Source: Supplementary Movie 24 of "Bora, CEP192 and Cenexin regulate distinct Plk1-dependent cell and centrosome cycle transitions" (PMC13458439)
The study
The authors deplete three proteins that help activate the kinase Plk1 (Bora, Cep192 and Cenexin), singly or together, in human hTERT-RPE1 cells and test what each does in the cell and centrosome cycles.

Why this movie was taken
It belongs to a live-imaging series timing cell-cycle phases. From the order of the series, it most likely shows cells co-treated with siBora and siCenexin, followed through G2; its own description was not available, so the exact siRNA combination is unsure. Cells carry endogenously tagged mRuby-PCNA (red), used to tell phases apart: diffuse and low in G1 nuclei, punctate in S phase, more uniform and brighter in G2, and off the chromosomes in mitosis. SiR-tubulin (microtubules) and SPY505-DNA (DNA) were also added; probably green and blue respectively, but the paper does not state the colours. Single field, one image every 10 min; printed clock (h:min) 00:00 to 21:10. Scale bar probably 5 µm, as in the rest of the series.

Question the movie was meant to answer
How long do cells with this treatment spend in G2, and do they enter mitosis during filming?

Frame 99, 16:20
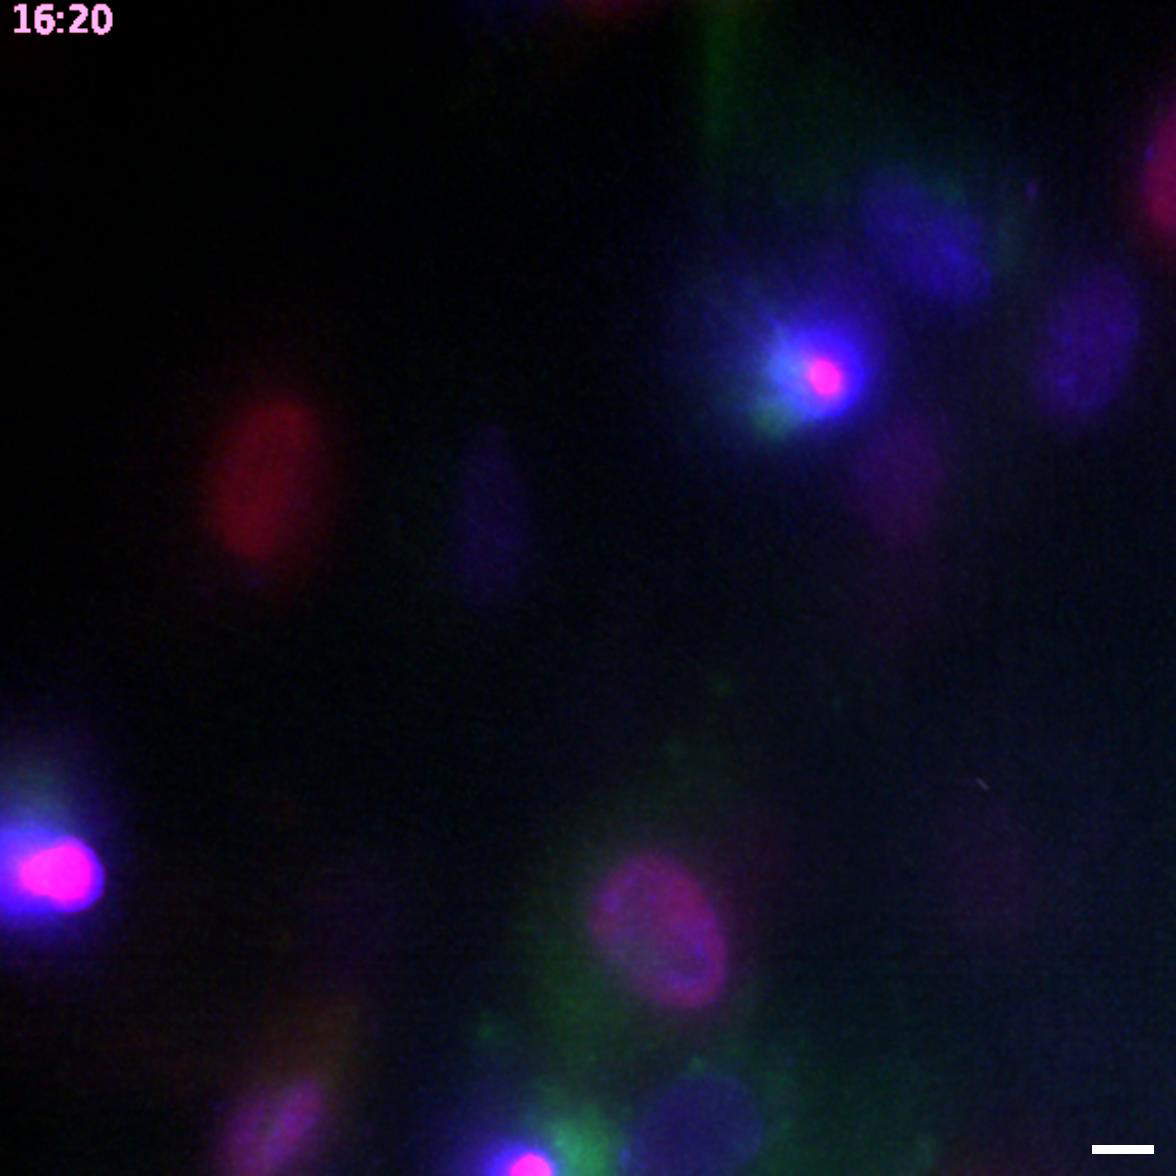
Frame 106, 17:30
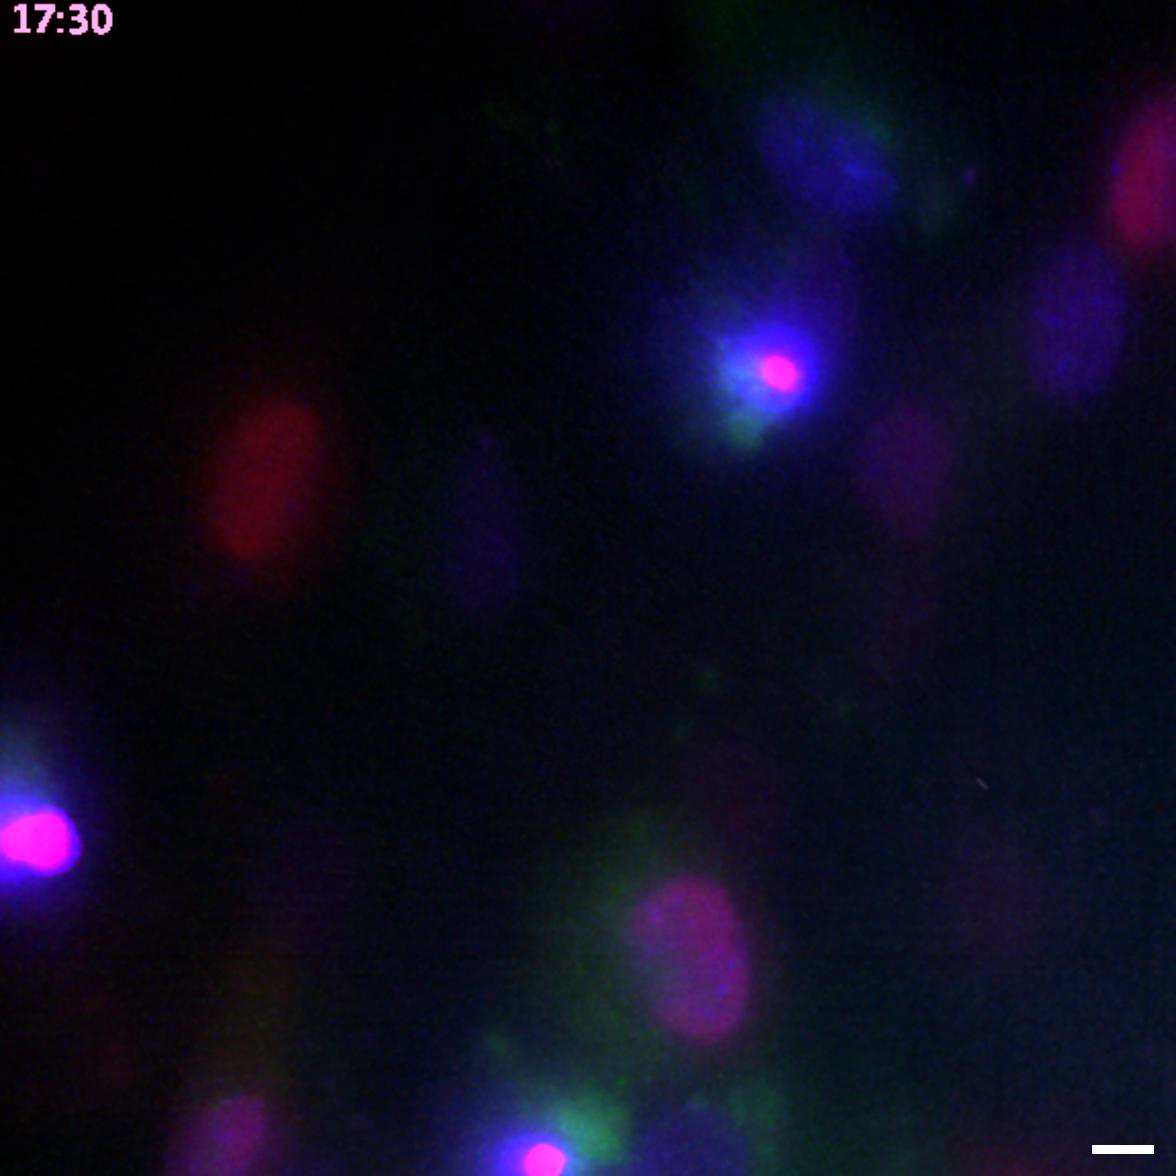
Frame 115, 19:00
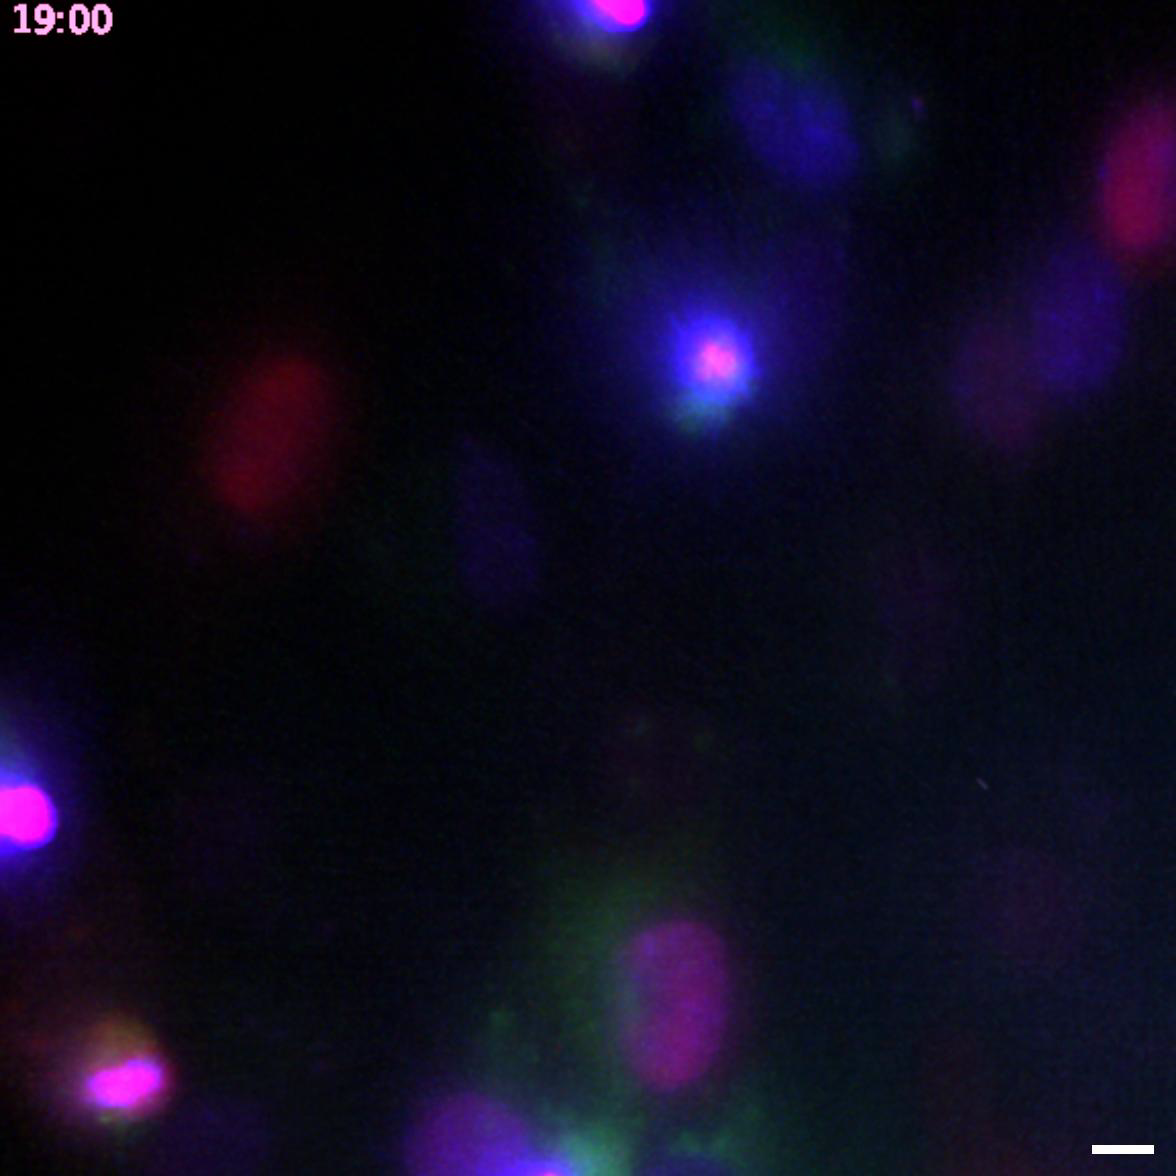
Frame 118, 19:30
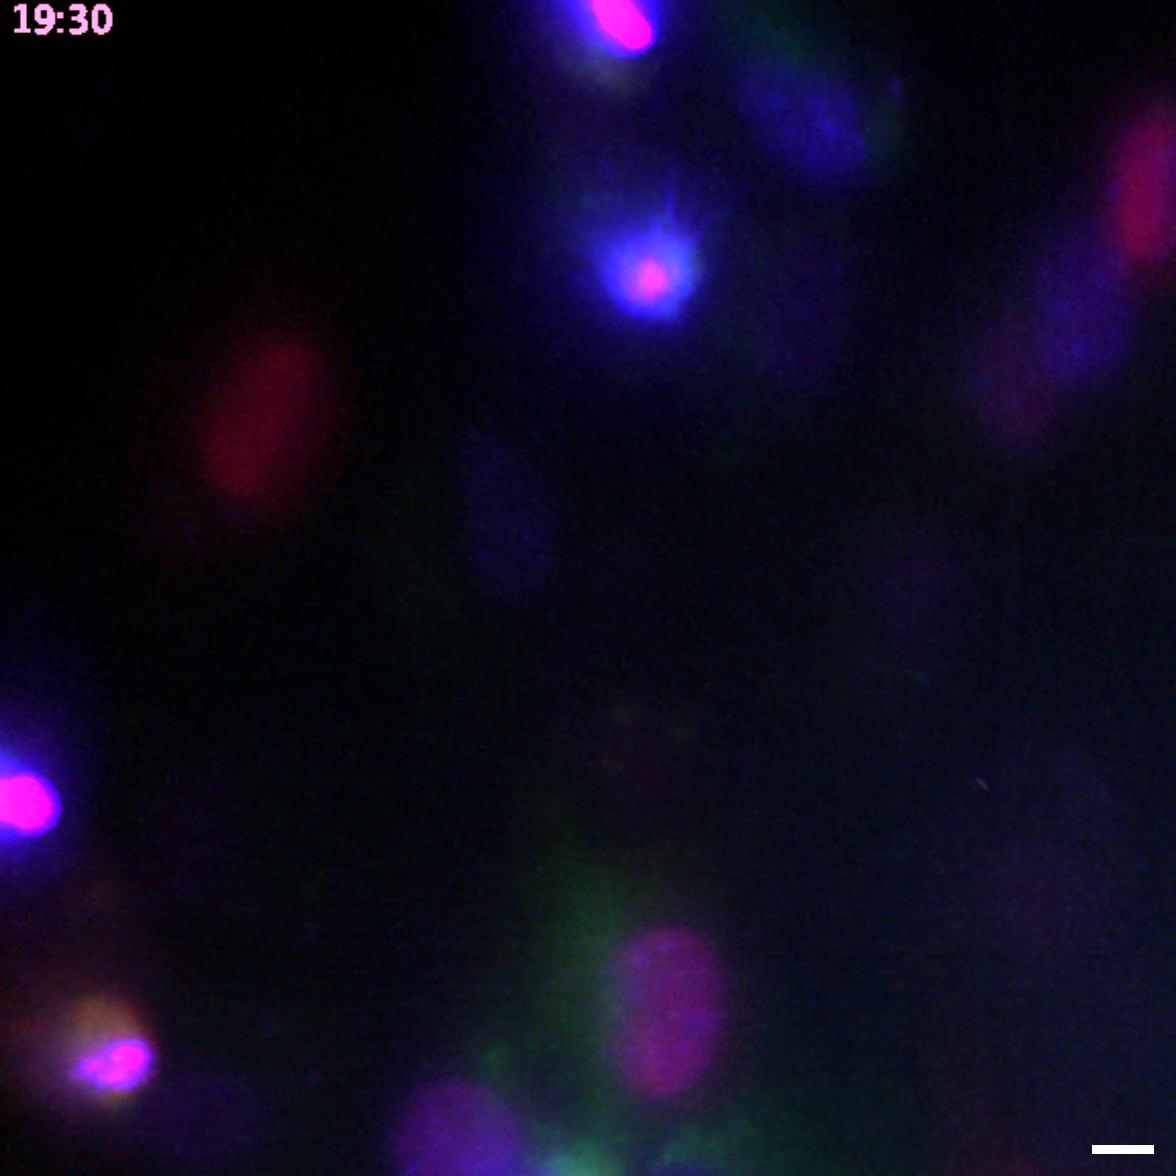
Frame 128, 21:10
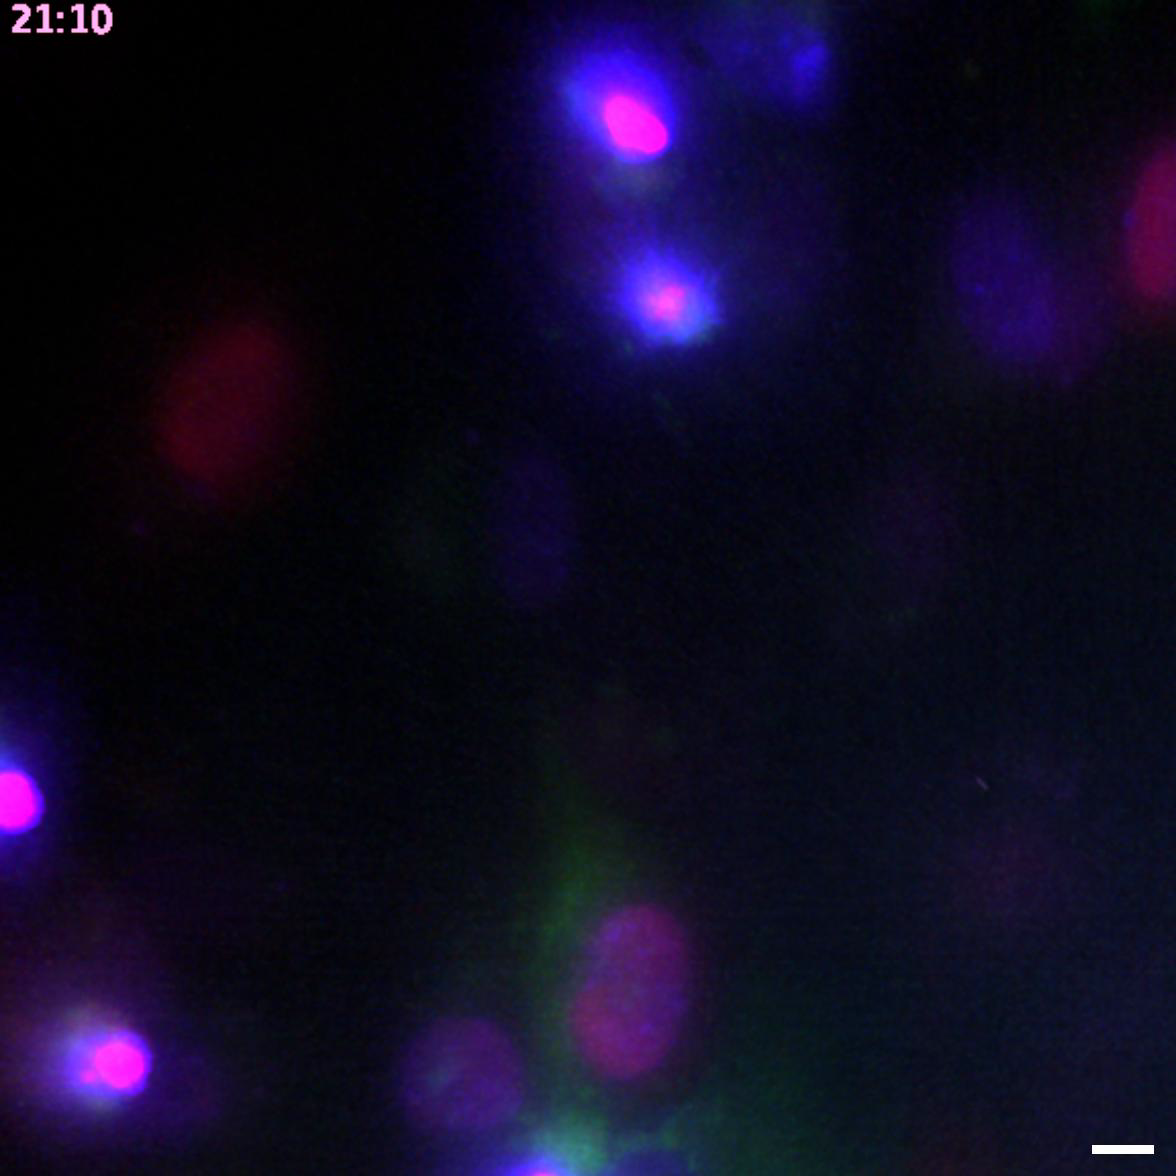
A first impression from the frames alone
The collapse after about 15 h in G2 may be a failed, monopolar mitosis and not simple interphase apoptosis. Seen: an elongated, PCNA-positive nucleus narrows beside a single bright tubulin spot (18:10-18:30). PCNA then spreads into a rounded cell body while chromatin breaks into dense clumps, which merge into a bar (18:50-19:20). The bar becomes a ball only after about 20:00. Known: Plk1 inhibition gives unseparated centrosomes and monopolar spindles, and PCNA leaves chromatin at envelope breakdown. Inference: release, clumping, one pole and an hour-long bar before collapse could be late mitotic entry with too little Plk1 followed by death in mitosis. Notes 17-19 settled on apoptosis mainly because no bipolar spindle or anaphase appeared, but monopolar arrest would show neither. The choice matters: one reading is a G2 block ending in death, the other is a delayed entry plus a spindle defect. The cell's identity is itself uncertain because it left view for more than an hour.

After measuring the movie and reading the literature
Delayed cell collapses; little sign of mitosis
One cell stalled for about 15 hours before division shrivels with much of its replication marker still in the nucleus and no lasting spindle pole, which fits cell death better than a failed one-poled division, though no death or mitosis marker was imaged.

What cannot be tested comes first: no caspase, cyclin B1, phospho-H3 or centrosome marker was imaged, frames are 10 min apart, and no clean monopolar cell with tagged PCNA was available for comparison. The verdict rests on one cell.

The question is whether this cell, about 15 h in G2 under siBora + siCenexin (treatment confirmed), tries to divide with one pole and dies, or simply dies.

The sequence described is there. At 18:10-18:40 the nucleus narrows beside a tubulin spot, the cell rounds, and chromatin becomes clumps, then from 18:50 a bar, then a ball. Some PCNA reaches the cytoplasm. Much of it stays.

A normal division in the same field is the test. As its DNA brightens, red on the DNA falls slightly (126 to 118) and a bipolar spindle appears; control Movie 8 does the same (73 to 66). In the target, red on the DNA more than doubles by 18:30. Dye bleed is too small: the red-on-blue slope is 0.19-0.27 in the 2 mitoses and 0.49-0.65 here. By the authors' criterion, PCNA leaving chromatin, this is not a standard mitotic entry.

The evidence is not all one way. The red/blue ratio falls in 3 of 3 other collapses about as much as in mitosis, so a fall is not specific to mitosis and those cells do not repeat the retention. A blurred siPlk1 mitosis-like cell (Movie 26) overlaps the target's ratio. The chromatin clumps look prometaphase-like.

The spot is a poor pole. It lies outside the chromatin above a thin tail, peaks at 18:30-18:40 and is lost by about 19:20, before the ball forms; at least 2 other corpses have tubulin foci. Clumps, bar and ball also appear in 3 of 3 other collapses seen from onset, one in a cell with very little PCNA.

I favour apoptosis-like collapse from prolonged G2 (about 75%) over monopolar mitosis (12%) or a brief aborted entry (10%). Cause is untested, including dye or light damage. Identity across the roughly one-hour exit is likely, not proven.

The paper reports the long G2 after Bora loss, not extended by Cenexin loss; I found no mention of these deaths in the passages read. The nearest paper, PMC4742190, shows both G2 block and mitotic death in Plk1-inhibited RPE-1 cells. Left as new is one labelled example. One point deserves a check: the Fig. 3D siBora example ends in a compact PCNA-bright nucleus, Movie 19's last frame. If such endings counted as G2 completion, some durations time death. One frame cannot decide this, and Fig. S3 was unavailable.

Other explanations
1. Late mitotic entry with a monopolar spindle, then death: about 12%. For: spot, clumps, rounding, partial PCNA release; known with Plk1 inhibition. Against: red on chromatin rises; no persistent pole at the chromatin; about 30 min from elongated nucleus to saturated mass. RPE-1 arrest in BI 2536 averaged 25.5 h (PMC4742190), a drug and not this knockdown. No clean monopolar cell with PCNA was available as a positive control, so this rival was never tested against its own example.
2. Aborted or very brief mitotic entry cut short by death: about 10%. Fits the two clumped frames and the leakage; 10-min sampling cannot exclude it.
3. Overlap, focus or dye bleed making PCNA look retained: about 3%. Bleed exists, but 2 verified mitoses cap it near slope 0.2-0.27, and rounding there did not raise red.
Phototoxicity or dye toxicity as the cause of death cannot be excluded; no death count in a matched control was made.

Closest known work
Nearest opened: PMC4742190 (passages). BI 2536 in RPE-1: 43% arrested in mitosis then died, 9% slipped, 47% never entered mitosis. Same: mix of G2 block and mitotic death when Plk1 is low. Differs: drug, H2B only, and G2-blocked cells were described as protected from death, whereas this cell seems to die from G2. Left as new: one PCNA- and tubulin-labelled example of such a collapse after Bora + Cenexin siRNA, nothing mechanistic.
PMC5962532 (abstract only): SiR-Hoechst causes DNA damage responses and G2 arrest; a different dye.
PMC7812317, PMC7997955 (abstracts only): Bora/Plk1 in mitotic entry; no matching death sequence.
PMC13458439: source, opened in parts.
Searches on nuclear breakdown in apoptosis and apoptotic microtubules found no direct match.

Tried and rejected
R/B fall as a mark of mitosis: rejected as specific, since it also falls in 3 of 3 other collapses. Ring-based red as a test of release: contaminated by blur. R/B after f114: blue saturated. Regression intercept and fine-scale red/blue correlation: do not discriminate. Movie 26 rounded cell as a quantitative siPlk1 control: out of focus, mask unstable, and its values overlap the target. Movie 19 upper corpse: collapse to a tubulin-bright ball seen at f79-85, not measured. Automatic track after f65: jumped to the corpse.

